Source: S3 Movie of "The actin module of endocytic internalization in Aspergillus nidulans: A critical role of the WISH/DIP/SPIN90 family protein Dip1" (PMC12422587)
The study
The authors tag F-actin reporters with fluorescent proteins, film them in living hyphae, and use mutants and drugs to test what organises actin and how it serves endocytosis and tip growth.

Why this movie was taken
It belongs to the part on how the actin and microtubule cytoskeletons relate. A hyphal tip cell expressing Lifeact, a small F-actin-binding peptide fused to a fluorescent protein (which one is not stated for this movie), was treated with benomyl (5 µM in the text), which depolymerises microtubules; the drug was then washed out. Only Lifeact is shown, in greyscale, in one panel; microtubules are not shown. In A. nidulans generally, Lifeact labels cortical endocytic patches, cables, septal rings and an apical spot, the Spitzenkörper. Z-stacks were taken once per minute; the view is probably a maximum projection. The clock is h:min, 00:00 to 01:44; the paper puts the first frame six minutes after washout. No scale bar. Many file frames are repeats.

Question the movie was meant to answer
After benomyl is removed, what happens over time to the F-actin distribution, and to the shape and growth of the hyphal tip?

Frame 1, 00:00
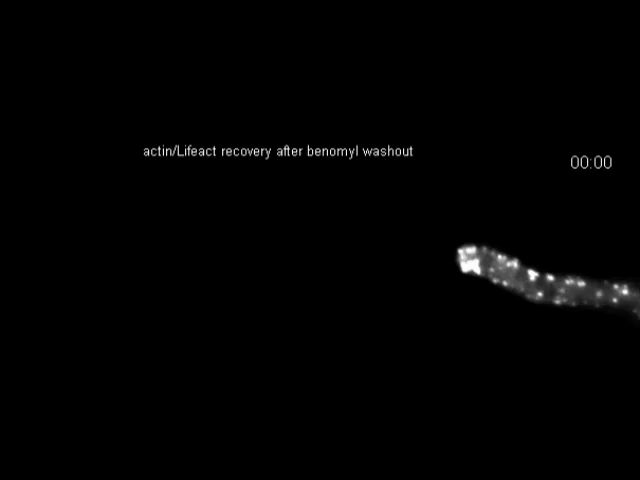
A growing *A. nidulans* hypha extends only at its apex, where secretory vesicles add membrane and wall-building enzymes. In work on this fungus, microtubules carry cargo over long distances, kinesin-1 and myosin-5 cooperate in bringing vesicles to the tip, and actin cables radiating from the Spitzenkörper guide the last stretch. Just behind the apex, a collar of cortical actin patches takes up excess membrane and recycles polarity proteins by endocytosis. Benomyl binds tubulin and removes the microtubules, so the washout asks whether F-actin and tip growth recover their order as microtubules presumably reassemble.

Six minutes after washout, this cell has concentrated F-actin in the last stretch of its tip: Lifeact forms large, merged masses along both flanks and reaches the front edge, heavier on one side, with a dimmer centre. That could be an endocytic collar crowded up to the apex, though saturation and projection hide individual patches. No separate apical spot or cables can be resolved. Behind the tip, discrete cortical puncta, probably endocytic patches, line the hypha, so patch assembly persists. The blunt, almost squared apex suggests that growth is slow or poorly focused, probably a legacy of the drug, but a single frame cannot show its rate.

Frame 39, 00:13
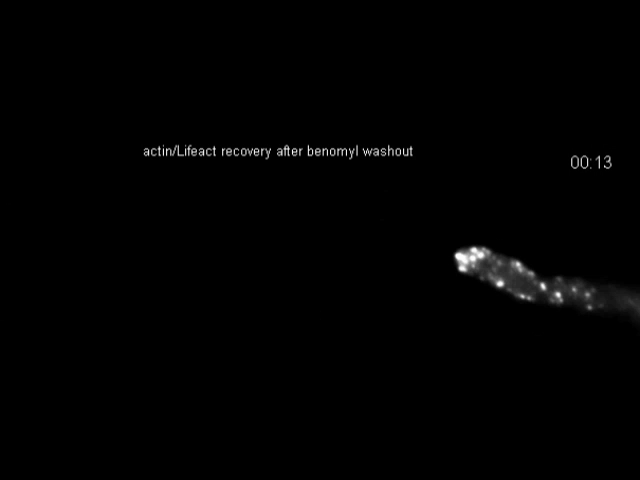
The hypha keeps assembling endocytic patches but has barely resumed growing. Its apex ends only a small fraction of a hyphal width ahead of where it began, close to the frame-to-frame wobble, whereas unhampered *A. nidulans* tips typically extend several micrometres in this time. The merged apical masses gave way within two minutes to separate puncta, which supports reading them as crowded patches. Actin patches generally last well under a minute, so at one stack per minute these are successive populations.

Their placement has not settled: patches spread back along the flanks around 00:04 to 00:08, then are again densest at the tip by 00:11 to 00:13. They still reach the very front, so no patch-free apical dome backed by a collar has formed. The end now looks slightly more tapered, perhaps an early sign of refocused polarity. Microtubules may already be regrowing unseen; if so, rebuilding vesicle supply and a focused exocytic site probably takes longer.

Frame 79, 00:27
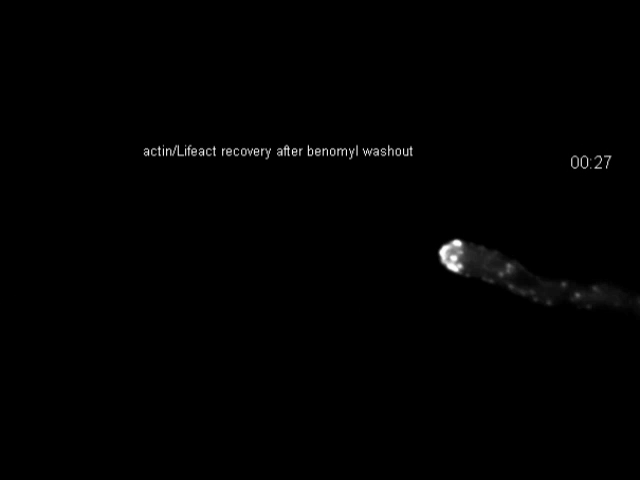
The hypha is starting to extend again, but it has not yet narrowed the zone it expands. The apex holds almost still until about 00:22, then advances; most of the interval's gain, roughly half a hyphal width, comes in the last five minutes. The apical end also broadens, by roughly a tenth of its width, so exocytosis has probably resumed over a wide cap rather than at a focused point. This is consistent with recovering microtubule-based vesicle supply, though microtubules are unseen.

Patch placement changes before and during this restart. Patches favour one flank at 00:15 and spread back along the cell at 00:17, then crowd into dense apical masses between 00:18 and 00:20. From 00:21 they line the front and both flanks, with the front dim only at 00:22. By 00:27 they form a compact cap with few bright patches behind it; this contrast within one frame is more reliable than overall brightness, which fluctuates. F-actin still lines the front, so this is not yet a subapical collar. The apical spot at 00:24 could be a Spitzenkörper or merged patches. The tip is now rounded, so the earlier taper was probably not a lasting sign of refocused polarity.

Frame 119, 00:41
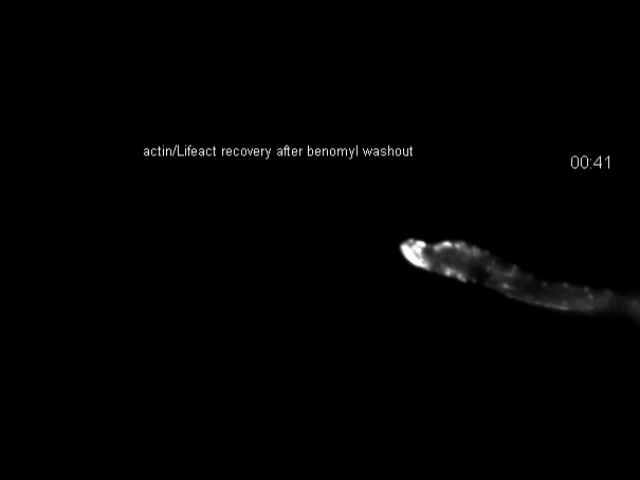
The hypha is now extending steadily and confining expansion to a narrower apex, as expected if exocytosis is becoming focused. It adds about one hyphal width in 14 minutes, roughly the pace set since 00:22. Relative to hyphal width, that resembles the slow extension of *A. nidulans* without microtubules in other work, about a third of normal (PMC3281053), so it does not yet require microtubule recovery. The end of the hypha keeps swelling until about 00:32, to roughly a fifth wider than at the first stack, then tapers. By 00:41 a slimmer tip projects from this bulge, with a notch on one flank and a slight turn in direction. The bulge includes the old apex and the first new growth, so it records poorly focused expansion during the restart rather than a shape fixed during drug treatment.

Endocytic F-actin follows the new apex but is not yet stably arranged. At 00:28 a row of patches lies behind a dim dome, the first collar-like pattern. Patches line both flanks at 00:29 and 00:31, but form a continuous arc around the front at 00:30 and a cap at 00:34. At 00:36 the front is slightly dimmer again, but by 00:41 F-actin reaches it, heavier on one flank. Lengthwise streaks behind the tip, clear at 00:33, 00:36 and 00:40 to 00:41, are probably actin cables, though aligned patches could look similar.

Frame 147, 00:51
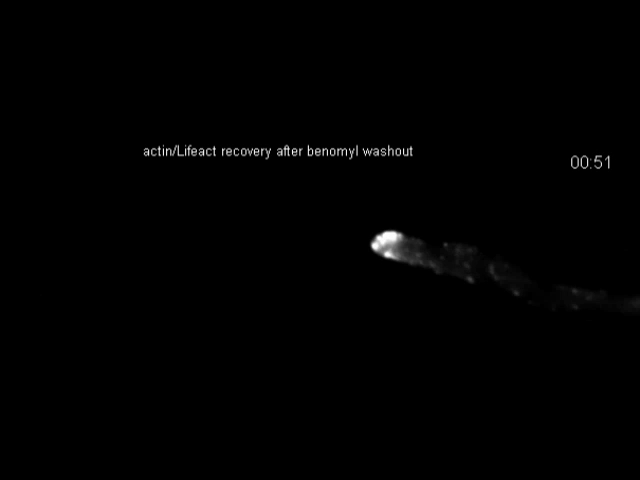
The hypha now builds a slimmer tube from its refocused apex and extends faster. It adds about one width of the new tube in ten minutes, unevenly: a small gain by 00:43, little until 00:47, then more than half of the total in the last four minutes, especially after 00:49. The bulge stays in place as the tip moves ahead and no longer widens, supporting the idea that its wall has set and only the apex expands. Vesicle delivery has probably become stronger and more focused.

Endocytic patches keep pace with the tip but still rearrange between stacks. They crowd into the knob-like end at 00:43 to 00:44, form a lopsided crescent at 00:46, and break into separate patches at 00:47. At 00:49 they make two flank bands behind a dimmer front, and at 00:50, as the tip starts its fastest advance, the bands are well separated from a dim, pointed dome. By 00:51 one flank is heavier again and a small spot marks the apex, either a patch or the Spitzenkörper. The collar is thus forming intermittently rather than established.

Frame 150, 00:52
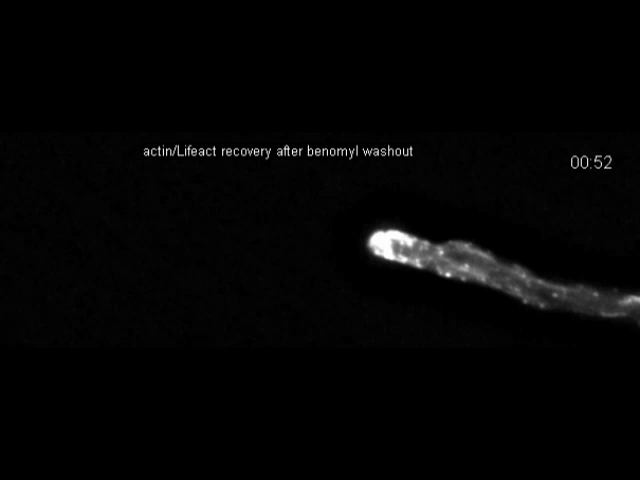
The hypha still concentrates its F-actin in the growing end, and this stack shows that patch assembly and probably cables also persist well behind it. The whole cell, including its diffuse cytoplasmic Lifeact, brightens together within a minute, so this is more likely a change in focus or display scaling than a burst of actin polymerisation. The apex gains at most about a tenth of a tube width, and glare could account for that.

At the tip, patches merge into a cap reaching the front, with two arms trailing along the flanks around a dimmer core, so the collar seen at 00:49 has not stabilised. Separate cortical patches continue behind it into the older, wider part, where lengthwise streaks support the earlier suggestion of cables, although cytoplasm squeezed around a nucleus or vacuole could look similar. The apparent scarcity of patches behind the tip at 00:27 may therefore have been overstated by dim display.

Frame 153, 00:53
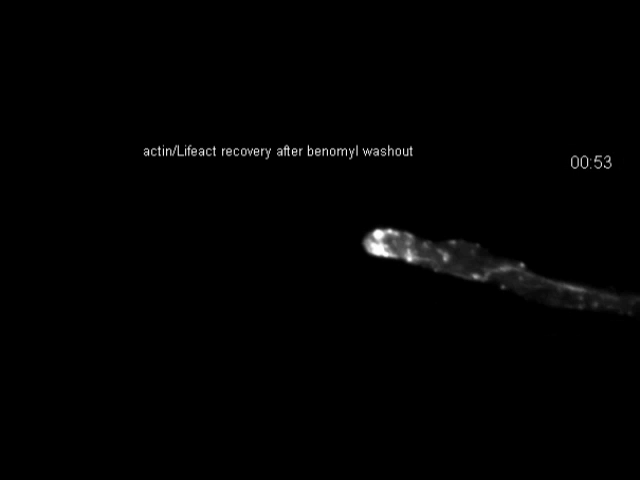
The hypha keeps extending, and behind the tip it now shows its longest and most continuous F-actin strand so far. A thin Lifeact strand leaves one flank of the older, wider part, crosses obliquely and continues backward along the opposite side for more than a hyphal width. Its narrow, continuous course against dim cytoplasm fits bundled filaments better than aligned patches or cytoplasm squeezed around an organelle. It could be a cable serving as a myosin-5 track. In untreated cells from the same study, however, similar long strands far behind the tip are actin 'worms' that move away from the apex. Stacks a minute apart cannot separate the two, and neither the strand's polarity nor any link to the apex can be seen.

The apex advances by about a sixth of a tube width in one minute, even though glare has decreased, so some real growth is likely. Patches behind the tip occupy largely different positions, as expected from turnover within a minute. At the end, F-actin separates into dense masses on both flanks with a slightly dimmer front, again collar-like but lopsided. The cell-wide dimming supports a focus or display change at 00:52.

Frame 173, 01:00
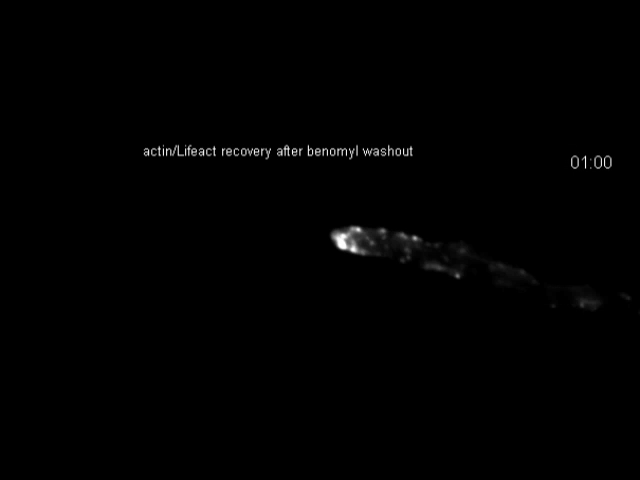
The hypha has moved from halting to nearly continuous extension, and its endocytic F-actin now takes up a collar position more often. The apex advances in every stack, adding slightly more than one tube width in seven minutes, faster than over the previous intervals and without the earlier pauses. Vesicle supply to the apex has probably become steadier, consistent with microtubule recovery, though microtubules remain unseen.

At 00:55 F-actin still lines the front as a continuous arc, but at 00:56 it forms two flank masses behind a dimmer apex, and at 00:57 a curved row of patches lies behind a clear, dim dome. Similar but lopsided arrangements follow at 00:59 and 01:00, as the end tapers. This fits exocytosis concentrated at the very tip with endocytic recycling just behind.

Thin strands behind the tip, including one at 00:55, suggest that cables persist but rearrange or leave focus between stacks. The fading rear probably reflects focus or display rather than actin loss.

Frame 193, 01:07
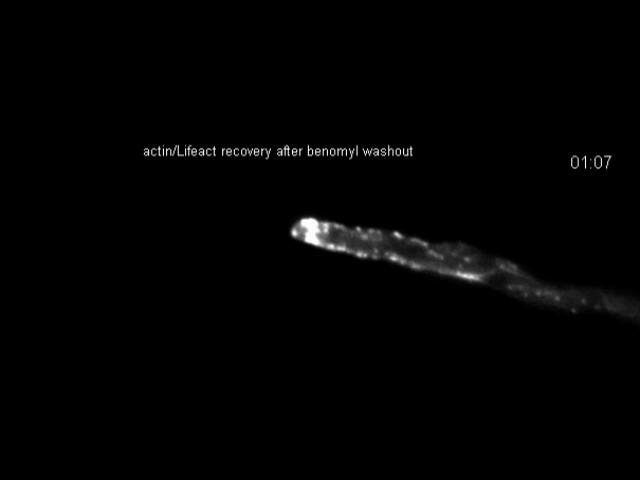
The hypha now holds its endocytic collar in place most of the time while extending steadily. The apex advances in every stack, though least around 01:03, gaining about one and a third tube widths in seven minutes, slightly faster than before. Since the new tube stays narrow, surface delivery is probably both well supplied and well confined.

At 01:01 flank patches joined by a thin row sit behind a clear dim dome, and at 01:02 and 01:07 they merge into a dense band across the tube. The arrangement loosens at 01:03 to 01:04, and at 01:06 the flank masses reach almost to the front, so the collar still fluctuates.

A small F-actin spot sits at or near the foremost point at 01:02, 01:04 and 01:07. Its recurrence ahead of the collar makes a Spitzenkörper more plausible, but its absence at 01:01 leaves a transient patch possible. Long flank streaks in the older part at 01:06 and 01:07 are probably cables.

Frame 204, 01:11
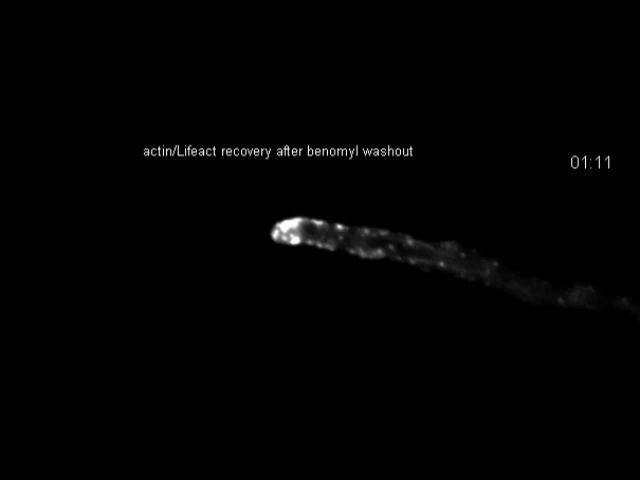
The hypha keeps extending without a pause, and its endocytic collar travels with the apex for three minutes before losing its order. The tip advances in every stack, by about two-thirds of a tube width in four minutes, so the pace is roughly maintained and delivery to the apex is probably still steady.

From 01:08 to 01:10, F-actin sits as flank masses, then as a band across the tube, behind a dim, tapered dome. By 01:11 patches reach the front again, heavier on one flank, and the end looks blunter. Growth continues through this, so one disordered stack does not mean the apex has stalled.

No distinct apical spot appears from 01:08 to 01:10, despite the clear dome, so the Spitzenkörper reading of the 01:07 spot is weaker. Short lengthwise strands run back from the collar at 01:10; they are probably cables near the tip, although rows of patches could look similar. The bright rear flank streak is gone by 01:08, through remodelling or a focus change.

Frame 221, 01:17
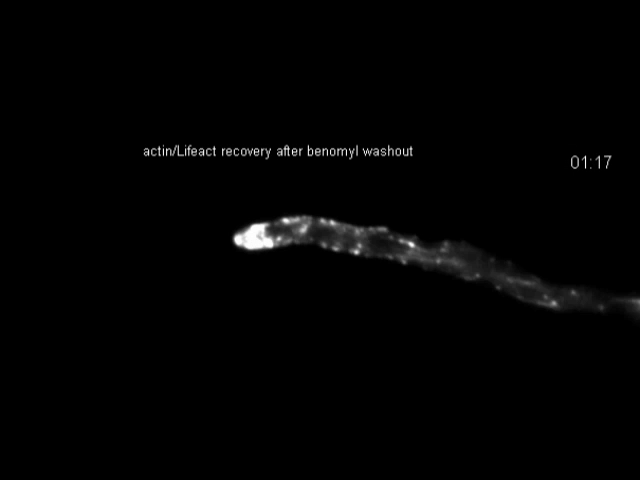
The hypha now looks fully polarised: an F-actin spot sits at its apex, with the endocytic collar just behind, as it extends about one and a third tube widths in six minutes, slightly faster than over the last interval. The spot occupies the foremost point, separated from the collar by a dim zone, at 01:12 and again from 01:14 to 01:16, and more faintly at 01:13. Because single patches turn over faster than this, its presence at the same site in five consecutive stacks favours the Spitzenkörper over a passing patch.

The collar alternates between a cross-band and paired flank masses but stays subapical through 01:16. At 01:17 it appears to merge forward toward the spot, though saturation as the whole cell brightens could exaggerate this.

From about 01:13 the tapered tip turns gently to one side, probably as the exocytic focus shifts; in other fungi, Spitzenkörper position steers growth. Long strands in the older part at 01:17 are probably cables.

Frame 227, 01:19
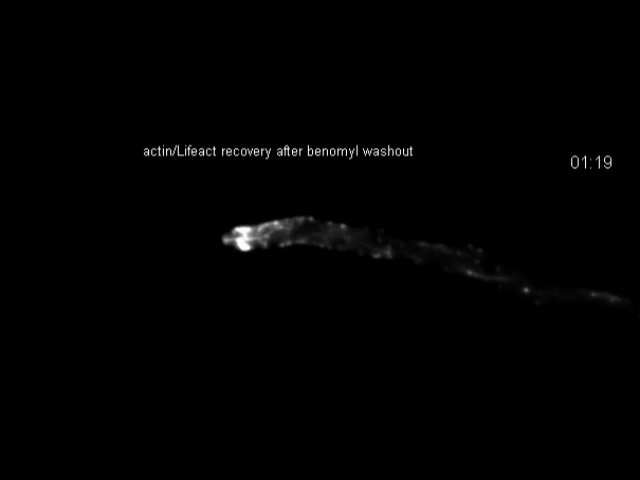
The hypha keeps extending while its tip F-actin sorts itself into three parts: an apical spot, a collar and, for the first time, a strand that seems to link them. The apex advances in both stacks, by about two-fifths of a tube width in two minutes, so the pace holds and delivery is probably still steady.

At 01:18 separate endocytic patches are resolved, heavier on one flank and extending close to the apex, so saturation explains only part of the forward merging at 01:17. By 01:19 they form two dense flank masses behind a dim dome. A thin axial strand runs from the apical spot between these masses and a little way behind them. It is probably a cable radiating from the Spitzenkörper, a possible myosin-5 track for the last stretch of delivery, though projection could align separate structures.

Long strands in the older part occupy different positions in the two stacks, suggesting that cables remodel or leave focus.

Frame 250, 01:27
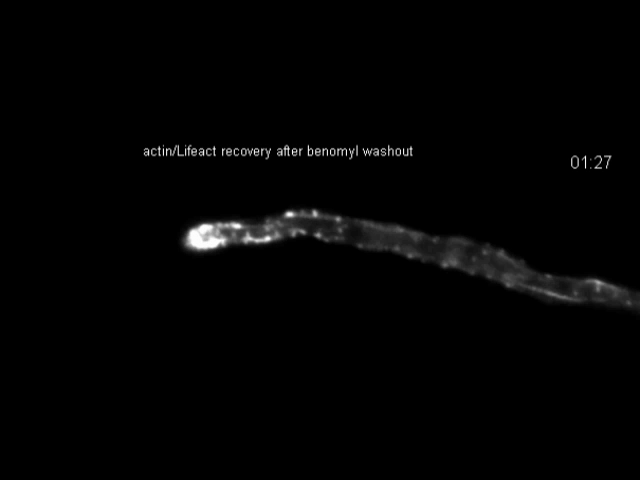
The hypha extends by about one and a third tube widths in eight minutes, without stopping. The stack labelled 01:24 is a copy of the 01:26 stack placed out of order, so its apparent jump forward, and the retreat at 01:25, did not happen. Without it, the apex advances in every stack, only modestly more slowly from 01:23 to 01:27 than before.

At 01:20 a distinct apical spot sits ahead of paired flank masses. The spot fades at 01:21 and 01:23, while the collar still forms a band behind a dim dome; at 01:22 patches crowd nearer the front. A spot joined to the collar by a short strand at 01:25 renews support for the cable seen at 01:19. At 01:26 the collar tilts, reaching farther forward on one flank, with a faintly labelled dome ahead. By 01:27 F-actin seems to wrap a blunter front around a dimmer core. A broad halo and saturation could hide a dim dome in that stack, however, so a forward creep of endocytosis is possible but not secure.

The collar is therefore still changing shape from minute to minute while growth continues. Patches and probable long cables persist behind.

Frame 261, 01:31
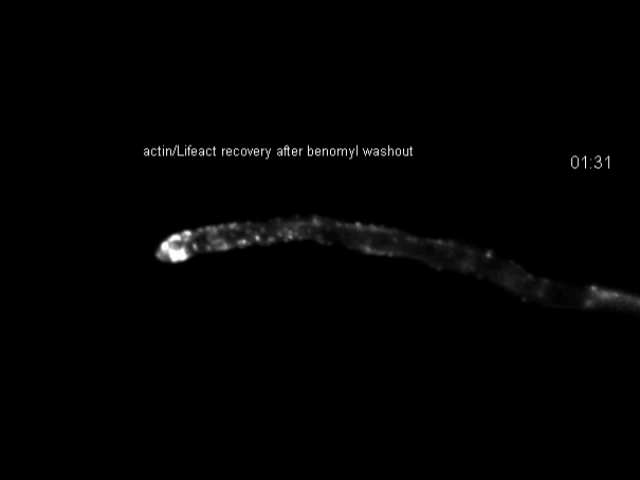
The hypha extends by slightly more than one tube width in four minutes, a pace at least matching its earlier best. The apex advances in every stack, least at 01:29, so the cap-like crowding at 01:27, whether real or produced by glare, was not the start of lost polarity.

By 01:28 the collar forms two flank masses behind a dim dome with a faint apical spot. At 01:29 patches seem to crowd forward, though glare again blurs the front, and at 01:30 a clearer spot reappears ahead of the collar, probably the Spitzenkörper. By 01:31 the collar lies obliquely, farther back on the side toward which the tip now points, perhaps because the exocytic focus has shifted that way.

A long strand in the older part at 01:29 is probably a cable. Farther back, F-actin outlines changing loops from 01:28 to 01:30, lost by 01:31. These may be cables or cortical actin around a vacuole or nucleus; an actin tangle preceding septation is possible, but no transverse ring forms.

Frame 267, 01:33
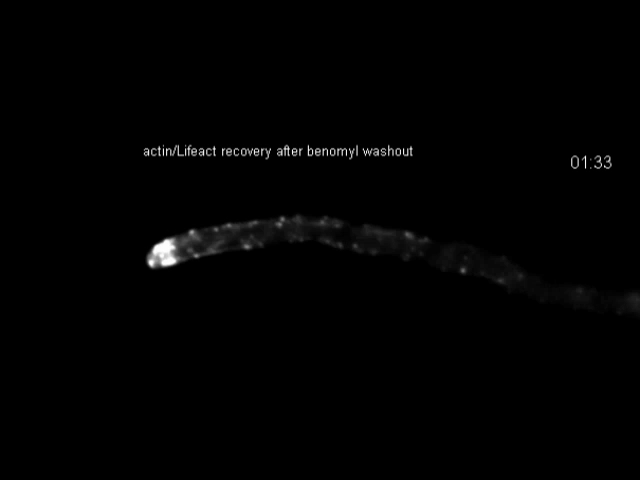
The hypha keeps extending and again carries a distinct apical F-actin spot, now on the side toward which it is turning. The apex advances in both stacks, by about two-fifths of a tube width in two minutes, so delivery is probably still well supplied.

The dome is dim and has no clear spot at 01:31. By 01:32 a bright spot occupies the foremost point, separated from the collar by a dim gap, and at 01:33 it remains at the front but off-centre, toward the inside of the bend. This supports the shift in exocytic focus suggested at 01:31, with the Spitzenkörper probably steering, although the spot could simply follow the turn.

Endocytic patches stay behind it as two unequal flank masses, oblique at 01:32 and more level by 01:33, when a small punctum lies between them and the dome looks rounder. Faint oblique strands behind the collar at 01:33 are probably cables, but no link to the spot is resolved.

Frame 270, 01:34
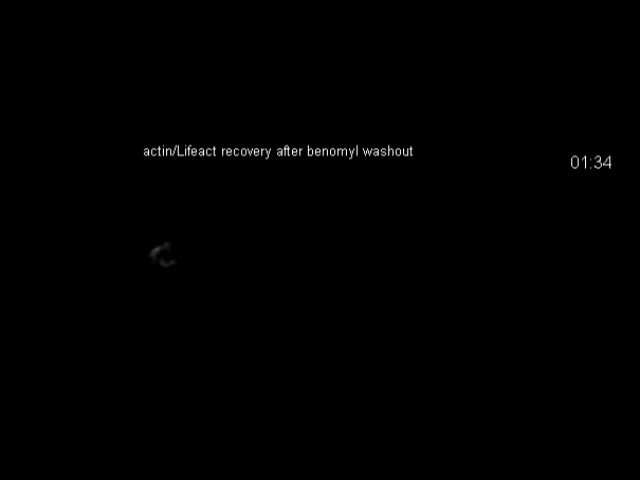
The hypha has probably not lost its F-actin. The whole cell, cytoplasm included, falls almost to black within one minute, which points to a failed exposure, lost focus or changed display scaling rather than actin depolymerisation. Only the most F-actin-rich structures remain visible, so the absence of patches and cables behind the tip says nothing about them.

Free of saturation, the tip F-actin resolves into an open arc around a dark core, as expected if endocytic patches line the cortex rather than fill the end. One arm, on the outer side of the bend, curves forward to the front of the visible signal; the other forms a shorter mass on the inner flank. The collar is therefore still lopsided. Because a dimly labelled dome would not show, the front of this arc need not be the apex, and the arc could still be subapical. The off-centre apical spot is not detectable: it may have dispersed, moved or fallen below the display. With the cell outline lost, growth over this minute cannot be measured.

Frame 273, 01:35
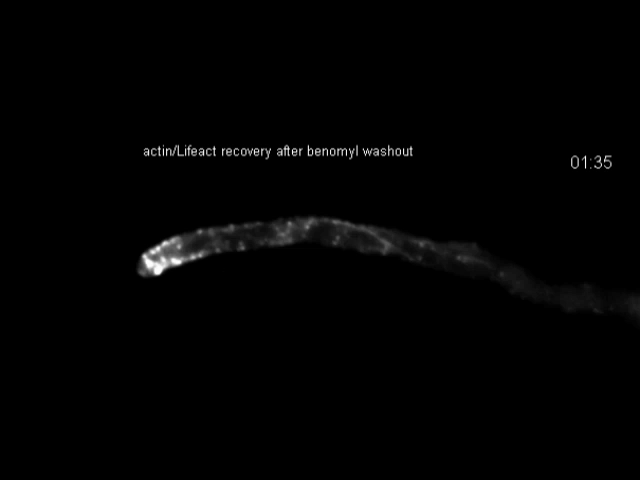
The hypha still has its full F-actin system and kept growing through the dark stack. Endocytic patches reappear along both flanks far behind the tip, and a long strand follows one flank of the older part, then crosses obliquely inward, probably a cable. Their return within a minute confirms that 01:34 was an imaging failure. The apex lies about two-fifths of a tube width ahead of its place at 01:33, as expected if extension held its usual pace over both minutes.

At the tip, the collar is an oblique band of dense masses, heaviest on the inner side of the bend, with a row of separate patches trailing along the outer flank. A dim dome lies ahead, skewed toward the inside of the bend, so exocytosis is probably still focused there. No distinct apical spot is resolved, only a faint brightening within the dome.

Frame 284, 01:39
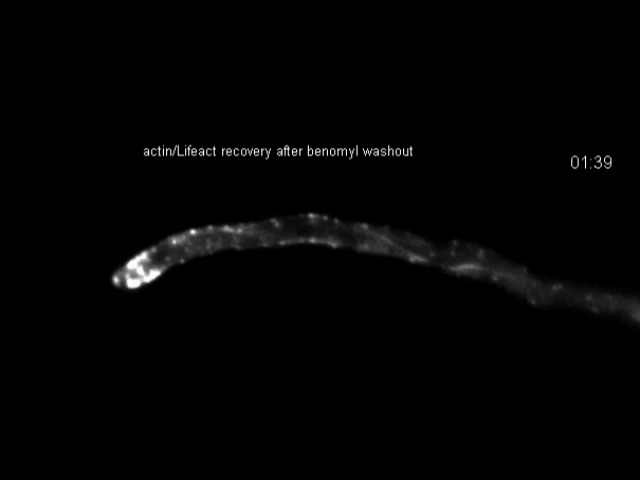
The hypha keeps extending evenly, adding about one tube width in four minutes, so apical delivery is probably well supplied. Its advance continues while tip F-actin rearranges every minute, showing that growth tolerates considerable patch turnover.

At 01:36 a bright spot occupies the apex ahead of two flank masses, and a thin strand crosses the tube behind them, probably a cable. The dome lacks a distinct spot at 01:37 and 01:38, but one returns at 01:39, with a dim gap before the collar. This fits a Spitzenkörper whose actin signal fluctuates. The spot now sits slightly toward the outer flank, so the bend may be easing.

The collar stays subapical. At 01:38 it closes into a loop around a dark core, perhaps patches and cables around an organelle; by 01:39 it breaks into separate masses.

In the older part, loops recur at 01:36 to 01:37, then long oblique strands dominate at 01:39. These are probably remodelling cables, since still no septal ring forms.

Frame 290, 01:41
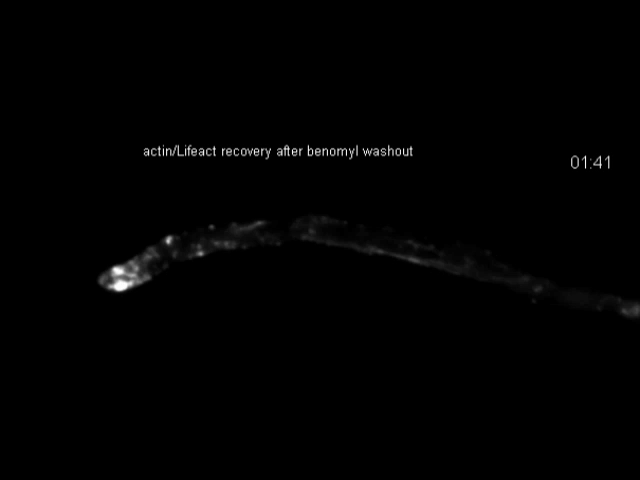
The hypha keeps extending at about the same pace as before, adding roughly half a tube width in two minutes, with both stacks contributing. Its apex now heads slightly toward the outer side of the bend, the side on which the apical spot lay at 01:39. This supports the idea that the bend is easing and is consistent with Spitzenkörper steering, though drift could contribute.

The spot remains at the front at 01:40, ahead of endocytic F-actin that joins across the tube behind a dim gap. By 01:41 no distinct spot is resolved; a faint rim outlines the dome, and the collar has separated into two flank masses, larger on the inner side. Fine strands behind them are probably cables.

In the older part, the oblique strands give way to a long strand along the inner flank, spanning several tube widths by 01:41. It is among the clearest filament bundles so far, either a cable or one of the moving actin 'worms' seen in untreated cells of this study. A cluster of puncta crossing the tube at 01:40 disperses within a minute, so it was probably patches rather than a septal ring.

